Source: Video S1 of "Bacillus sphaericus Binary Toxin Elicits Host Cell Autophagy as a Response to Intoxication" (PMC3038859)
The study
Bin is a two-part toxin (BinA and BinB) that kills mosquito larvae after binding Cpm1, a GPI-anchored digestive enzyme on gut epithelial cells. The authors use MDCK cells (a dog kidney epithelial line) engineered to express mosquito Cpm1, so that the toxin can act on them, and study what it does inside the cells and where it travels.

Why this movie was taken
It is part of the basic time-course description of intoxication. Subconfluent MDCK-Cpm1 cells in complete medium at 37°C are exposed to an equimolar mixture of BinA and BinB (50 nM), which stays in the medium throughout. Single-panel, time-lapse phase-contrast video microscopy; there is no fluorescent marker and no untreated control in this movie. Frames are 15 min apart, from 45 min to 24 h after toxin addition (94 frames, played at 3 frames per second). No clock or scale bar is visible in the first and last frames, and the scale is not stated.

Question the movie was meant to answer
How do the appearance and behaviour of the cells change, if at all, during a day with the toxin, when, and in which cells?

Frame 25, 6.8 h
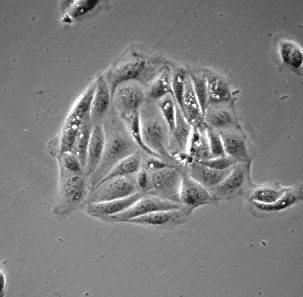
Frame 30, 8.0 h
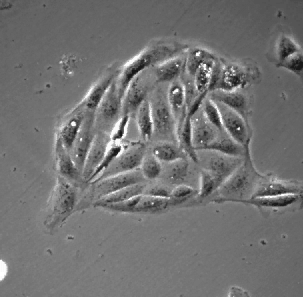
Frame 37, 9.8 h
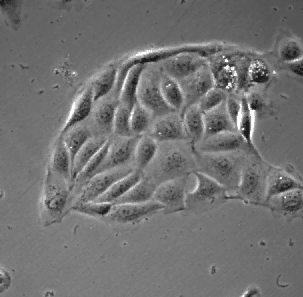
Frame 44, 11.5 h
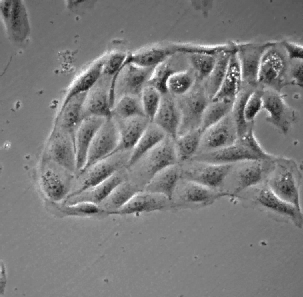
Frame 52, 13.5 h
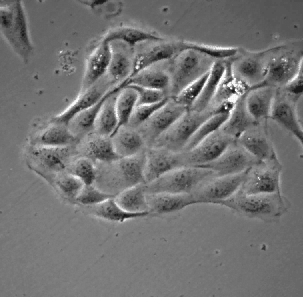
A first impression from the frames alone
Post-division vacuolation appears late and looks regional: early divisions and left-margin divisions leave mostly clear daughters. Frames: daughters of the 6-10.5 h divisions stay clear or keep only an inherited body. Several upper and right interior divisions after about 13-16 h give loaded daughters, while late divisions at the left margin (18.2 h), lower interior (18.8 h), lower left (21.0 h) and right margin (22.2 h) give clear ones. Inference: competence may need slow accumulation of internal toxin or stress, a refractory period after the first wave that must expire, or heritable Cpm1 level in sublineages of the original islands. The notes record exceptions, but not this time and place pattern.

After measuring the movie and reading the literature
Vacuolation at division: late, patchy, not clearly regional
In one field of toxin-treated dog kidney cells, 7 of 20 divisions after 13 hours and 0 of 6 between 6 and 10.5 hours gave daughters full of bright vacuoles, a difference too small in number to be sure of, and the affected divisions did not follow a reliable region or founder island.

Cells exposed to Bin first fill with vacuoles, mostly recover, and some vacuolate again around division. The first reader proposed that this second vacuolation is late and regional. I listed 27 divisions in this one field and scored daughters about an hour after splitting, by hand-placed centres and not blind.

The description partly holds. None of six divisions between 6.25 and 10 h gave loaded daughters; 7 of 20 from 13.5 h did. But the difference is not secure (p=0.15). It vanishes if the 3.75 h division, whose daughters look vacuolated, is counted as loaded (1/7 v 7/20, p=0.63), and weakens if divisions with already vacuolated mothers are dropped (0/6 v 4/17, p=0.54). Nor is the rise steady: 6 of 11 loaded from 13.5 to 20.0 h and 1 of 9 later.

The regional half is weak. The named clear divisions at the left, lower-left and right margins are real. But a left-third division at 19.25 h and a bottom-margin one at 20 h loaded both daughters, and two divisions in one right-hand patch, 1 h apart, had opposite outcomes. Thirds, edge and neighbour tests found nothing; left half against right half was 1/10 against 6/10 (p=0.057), one of several cuts. Twenty divisions could miss a moderate effect. In Video S3, left-edge and bottom divisions loaded while an interior one stayed clear; in S4 the loaded cell was at an edge. S2 is a crop of this movie.

Sisters behave alike: only 1 of 19 late pairs differed, where 8.8 would be expected from independent daughters. Rough backtracking found loaded and clear dividers in both founder islands (4/13 v 2/6). In at least three loaded cases the mother already held vacuoles before cleavage. I infer that the outcome is mostly set in the mother. What sets it (receptor, toxin load, autophagy, finer lineage, an earlier division) is untested, because the movie has no marker, and I recovered no full pedigrees.

The paper names post-mitotic vacuolation and plots its share among vacuolated cells rising through the day in three experiments. It attributes it to reduced autophagy in mitosis, in line with a later review. In the passages and figures I saw, it does not count failed divisions, their place or sister agreement. Sister likeness independent of proximity is known for cisplatin. The late appearance is thus already reported, and the regional pattern is not established.

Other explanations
1. Real rise with time (toxin accumulation or loss of first-wave protection). For: 0/6 then 6/11, p=0.043, window chosen afterwards; Fig 3A rises. Against: planned contrast p=0.15, p=0.63 with B loaded, fall to 1/9 after 20.2 h. Lowered to about 0.25; compatible with the best explanation.
2. Right/interior region matters. For: 6/10 right v 1/10 left. Against: Q, T, all other spatial tests, S3/S4. About 0.12.
3. Heritable Cpm1 level. By founder island: against, 4/13 v 2/6, about 0.05. By finer sublineage: untested; sister agreement would fit; about 0.15. Needs end-point Cpm1 stain.
4. Refractory period after a first-wave division: full pedigrees not recovered, untested, about 0.05.
5. Visibility artefact from rounding, focus or halo: halos did fool the index, but the seven loaded cases are discrete bright bodies lasting many frames. About 0.05.

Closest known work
Nearest: PMC3038859 (keyword passages; Figs 3, 4, 7, S3 opened). Same cells and movie; names post-mitotic vacuolation, shows its share growing with time, proposes mitotic down-regulation of autophagy. Left over: how many divisions fail to load (13 of 20 late), sister agreement (18 of 19), and absence of a clear region.
PMC8414588 (passages opened): review; bulk autophagy suppressed in mitosis, fewer but larger lysosomes; general mechanism, no toxin.
PMC6299096 (passages opened): sister fates under cisplatin are alike and not explained by proximity; same kind of result, other drug and outcome.
PMC9387486, PMC8073846 (passages opened): later Bin papers; the passages concern toxin-induced vacuolation; no post-mitotic result found.
PMC11581322 (abstract opening only): a polyomavirus causing early transient vacuolation in a fraction of kidney cells; not tied to division.

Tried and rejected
Whole-sheet bright-spot index and tertile map: counted halos and debris (372 in the first frames), did not fall as the first wave cleared; not used. Left/right half split: near significance but one of several post hoc cuts. Nearest-neighbour clustering: none, weak with 20 divisions. Founder-island backtracking: no separation; tracks are rough (U1 and U2 merge on one ancestor). Rescoring B, L, O, Q, U2: weakens the time contrast in all cases but U2 (p=0.13). Full pedigrees not attempted. Splice or drift: only frame 1-2 jumps clearly, before any scored division.

